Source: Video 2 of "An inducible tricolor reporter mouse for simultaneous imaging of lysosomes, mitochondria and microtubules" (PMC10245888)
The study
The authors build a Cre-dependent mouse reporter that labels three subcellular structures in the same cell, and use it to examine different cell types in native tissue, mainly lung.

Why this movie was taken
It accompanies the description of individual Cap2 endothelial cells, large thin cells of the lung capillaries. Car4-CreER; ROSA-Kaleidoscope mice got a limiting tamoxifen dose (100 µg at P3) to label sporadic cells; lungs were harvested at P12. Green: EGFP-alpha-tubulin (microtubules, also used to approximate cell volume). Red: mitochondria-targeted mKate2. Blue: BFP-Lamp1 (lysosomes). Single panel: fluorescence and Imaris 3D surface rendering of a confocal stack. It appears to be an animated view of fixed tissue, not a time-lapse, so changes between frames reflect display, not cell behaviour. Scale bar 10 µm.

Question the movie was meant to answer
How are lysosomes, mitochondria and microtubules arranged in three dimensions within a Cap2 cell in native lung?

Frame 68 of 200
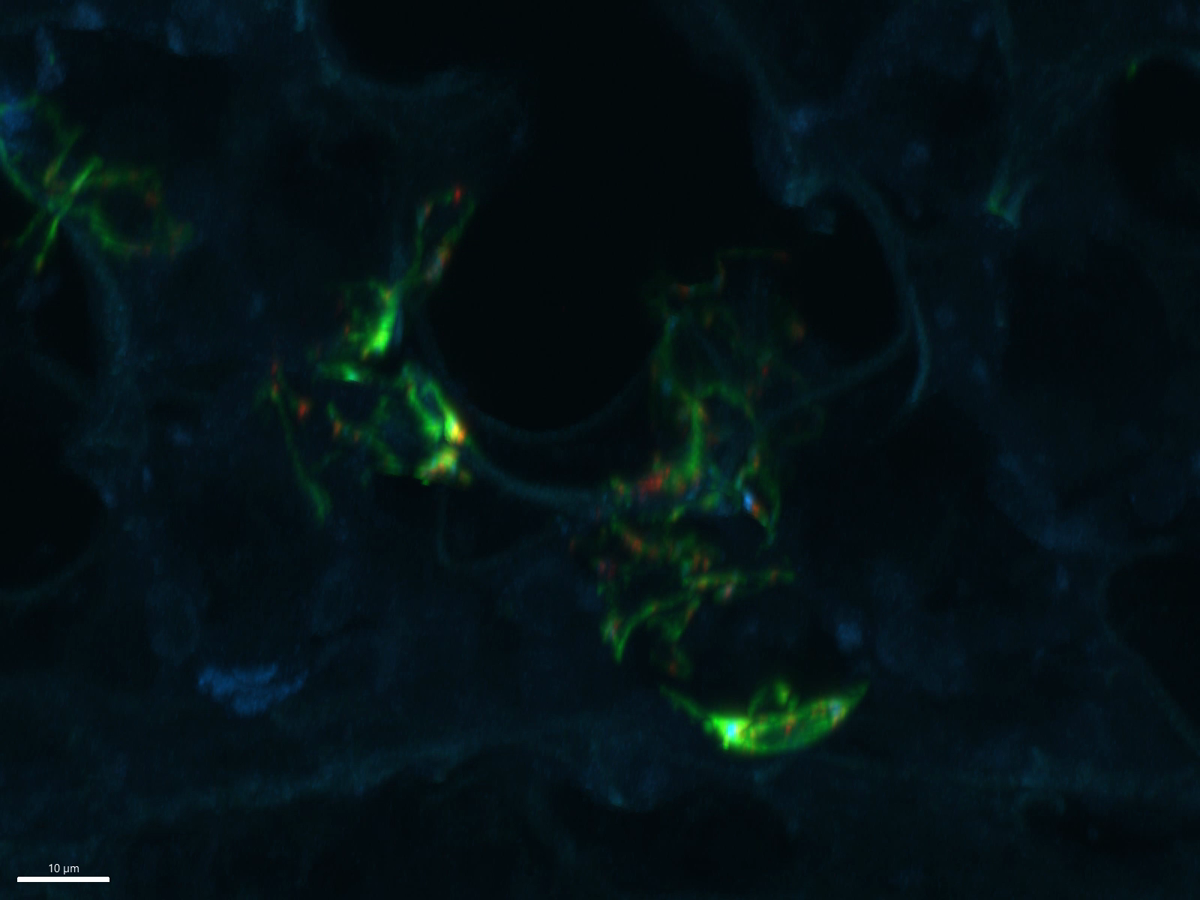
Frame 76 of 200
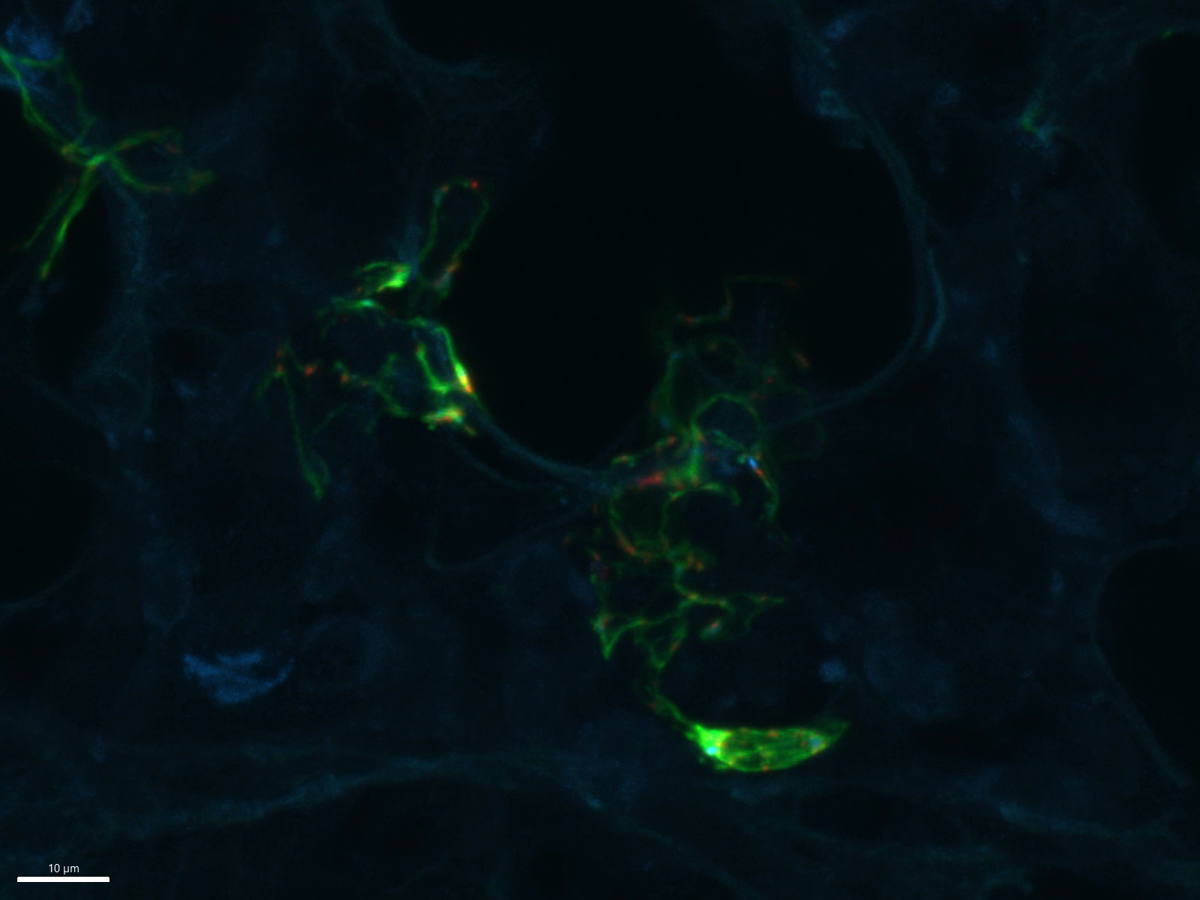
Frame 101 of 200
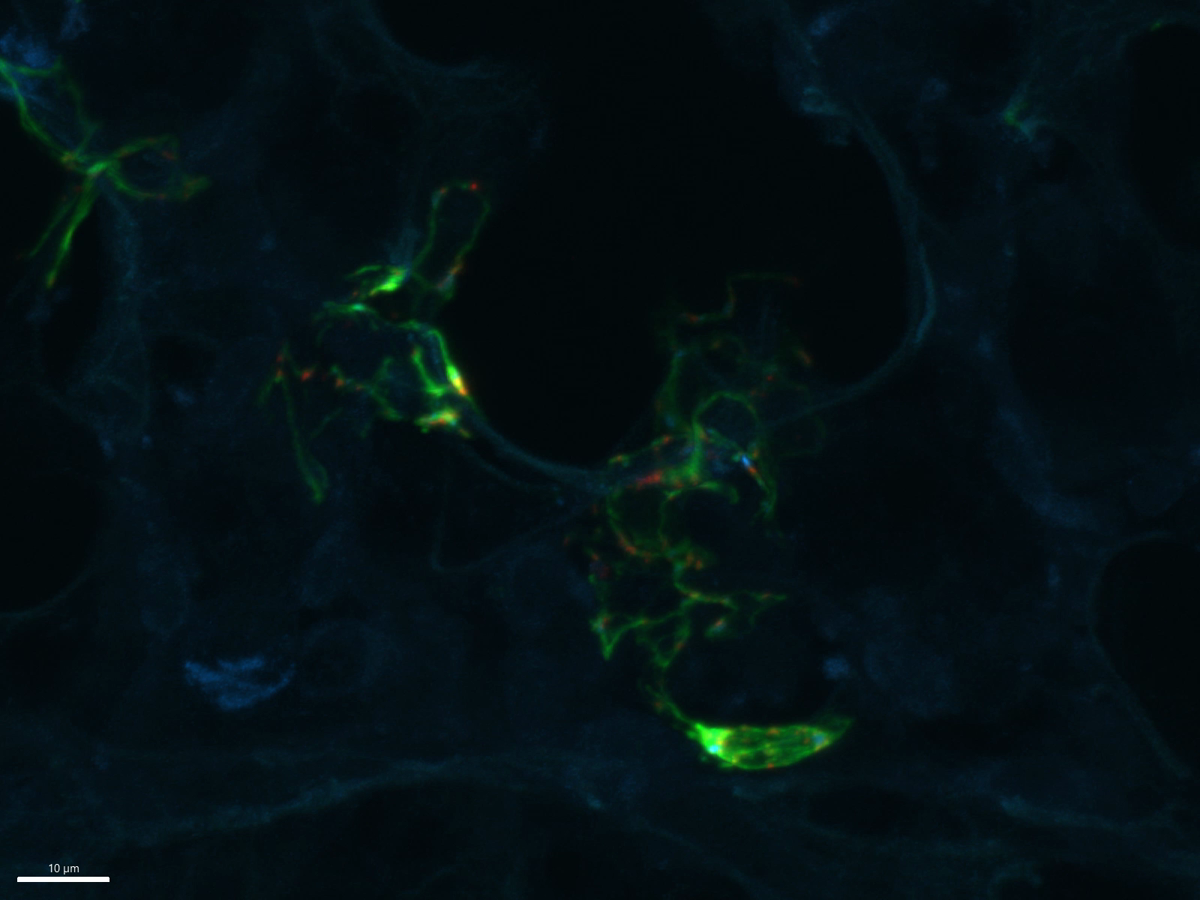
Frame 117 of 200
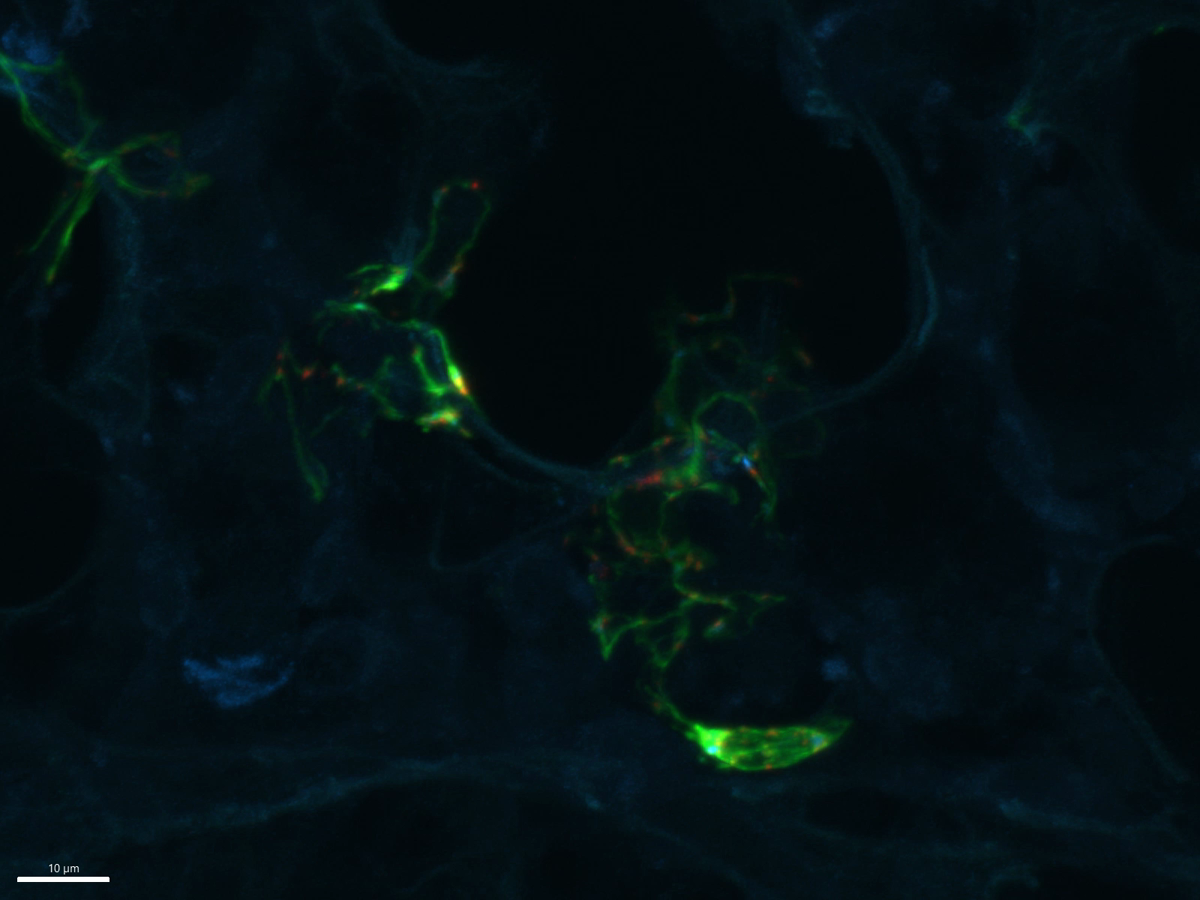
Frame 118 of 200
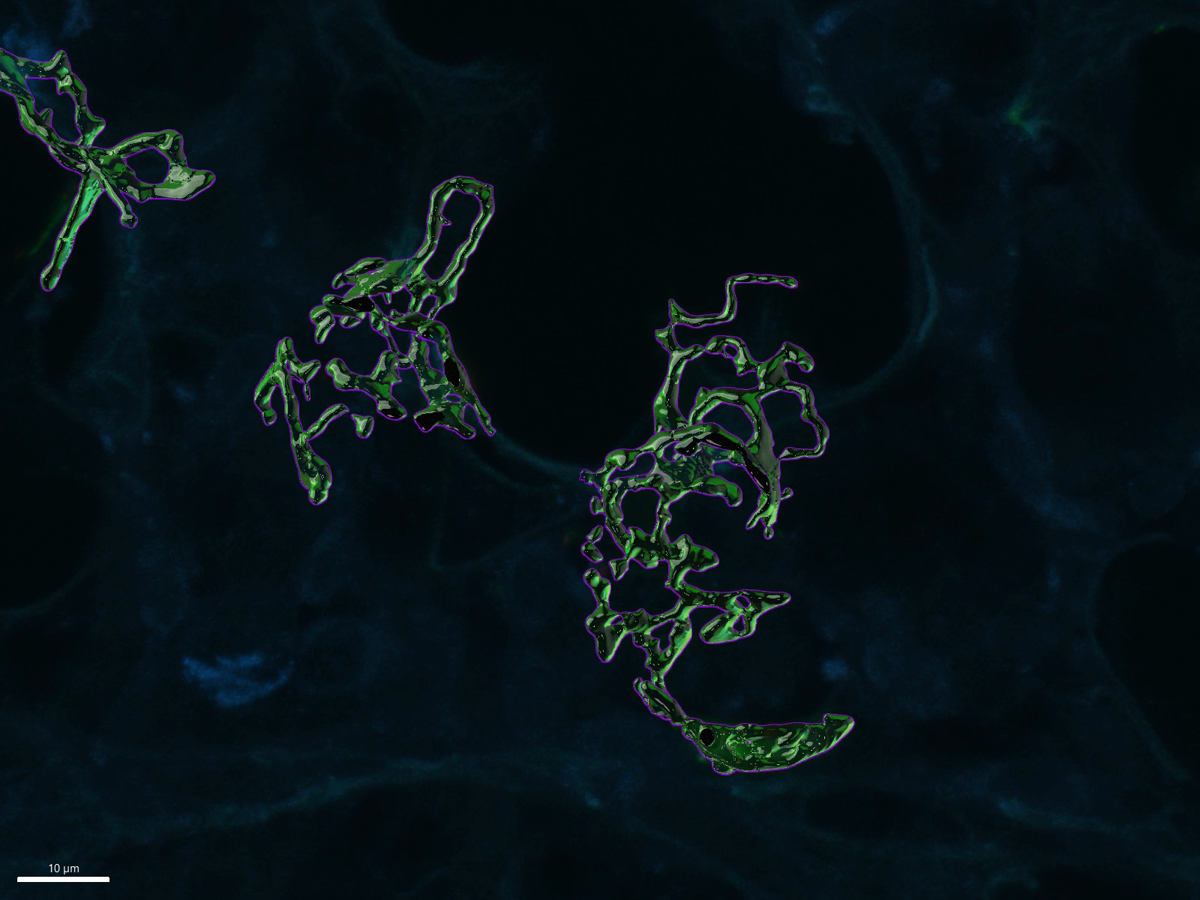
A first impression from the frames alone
A second organelle hub far from the presumed nucleus. Frames show the densest mitochondrial signal of the net in this one region (frames 68-117). The rendering later places both large net lysosomes there too (frames 171-197), while other arms carry single small pieces. From established knowledge, lysosomes often cluster near the nucleus. A peripheral hub would suggest that a very thin, perforated cell builds a local service station beyond its narrow neck, for ATP supply, calcium handling and degradation. This is inference: the region may simply have thicker cytoplasm, or several arms may overlap in depth. The notes report the cluster and the lysosomes but not that they form one hub.

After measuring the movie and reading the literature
Apparent organelle hub is a depth overlap
In the one lung capillary cell that could be checked, a real clump of mitochondria lies about 30 micrometres from the presumed cell body, but the two large lysosomes that seem to join it (2 of 2) sit on a different arm about 11-13 micrometres away in three dimensions, so the images do not show a combined hub.

What cannot be tested comes first: this is one fixed Cap2 cell with no nuclear stain and no cytoplasm marker, so neither the nucleus position nor organelle density per cytoplasm can be proved. No other opened movie was found to show a Cap2 cell.

The first reader saw a dense mitochondrial patch midway along the net, with both large net lysosomes in the same place, and proposed a service hub far from the nucleus.

The mitochondrial half is real. A 4-µm disc holds about a quarter of the net's mitochondrial signal in a tenth of its area, and its three central spots lie at almost the same depth. It is about 30 µm from a lens-shaped body that probably holds the nucleus (inferred).

Whether it is special is open. Tubulin peaks there too. Mitochondrial signal per tubulin is about twice the net median and above the body's, but is not the net's maximum, and a neighbouring stretch scores higher. The count of mitochondrial spots within 5 µm is not raised, although bright spots may merge. A second, partial net in the movie also has a mitochondria- and tubulin-rich node, but its nucleus is not located, so it may be perinuclear.

The lysosomal half fails for 2 of 2 lysosomes. The animation turns a fixed volume, so parallax gives depth. A single-axis fit places them 9 and 11 µm in depth from the mitochondrial core, 12.3 and 11.6 µm in 3D. A fit with no assumed axis, using 56 tracks, gives 13.0 and 11.2 µm, against 8.4 and 3.9 µm in projection. Between frames 76 and 86 they shift 31 and 37 pixels, where objects at the patch's depth should shift about 2 and 0. The rendered surfaces agree: both ride up on a separate arch while the main mitochondrial surface stays put. The fainter lysosome is less secure, because it is close to wall haze and has a larger fit residual. This meets the reader's own refutation: arms overlapping in depth.

The source says Cap2 organelles lie near the nucleus and along microtubules, plots Cap2 organelles beyond 20-30 µm from the nucleus, and uses 'outposts' for AT1 cells. The nearest independent paper opened found mitochondrial aggregates away from the nucleus to be rare in human AT1 cells.

So the combined hub is a projection coincidence in this cell. What is left is one mitochondrial group at one branch node, of unknown cause.

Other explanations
1. True hub of mitochondria plus lysosomes (about 4%). For: 3.9 and 8.4 µm apart in projection. Against: 2 of 2 lysosomes are 11-13 µm away in 3D, on another arm. 
2. Mitochondria-only outpost with real enrichment per cytoplasm (about 25%, compatible with the best explanation). For: about a quarter of net red signal in a tenth of its area; red/green about twice the net median. Against: not the red/green maximum, a neighbouring stretch is higher, and spot count is not raised. Deciding test cannot be run. 
3. The patch is the nuclear region and the lens is another cell (about 7%). For: in Fig. 4A the nucleus sits mid-net among organelles. Against: no clear rounded tubulin-free pocket was seen at the patch, and the lens joins the net by a continuous neck. No nuclear stain to settle it. 
4. Alveolar-wall haze passes for lysosome (about 5% for the bright one, 20% for the fainter). Bright peak 215, fainter 76, nearby haze about 60.

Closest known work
PMC10245888 (source, opened): same cell type and movie; Cap2 organelles along microtubules and far from the nucleus in the plot, outposts named for AT1. Left as new: only a single large mitochondrial group at one Cap2 branch node, unexplained. 
PMC11573795 (opened), nearest independent paper: human AT1 cells; mitochondrial aggregates away from the nucleus exist but are rare (14 of 1779 infant and 15 of 1054 adult images). Same: aggregate in a very thin alveolar cell. Differs: epithelium, human, EM, no lysosomes. 
PMC7910248 (opened by term search) and PMC12927525 (opened by term search; zebrafish gill aerocytes, FIB-SEM): returned passages give no organelle map. 
PMC9554796, PMC7176435: search listings only.

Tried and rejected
Counting blue peaks in 2D: wall haze gives dozens of weak peaks. Unconstrained tracking of the fainter lysosome failed (rms 4 px); replaced by a constrained track. Several weak blue tracks had 15-25 px residuals and are unused. The mitochondrion beside the bright lysosome came out at the same depth as it in a check (9.1 µm) but its stricter track failed in a check, so it is supporting only. Exact green unmixing by frame identity was imperfect (correlation 0.87-0.97); green was corrected by the measured blue leak of 0.46.

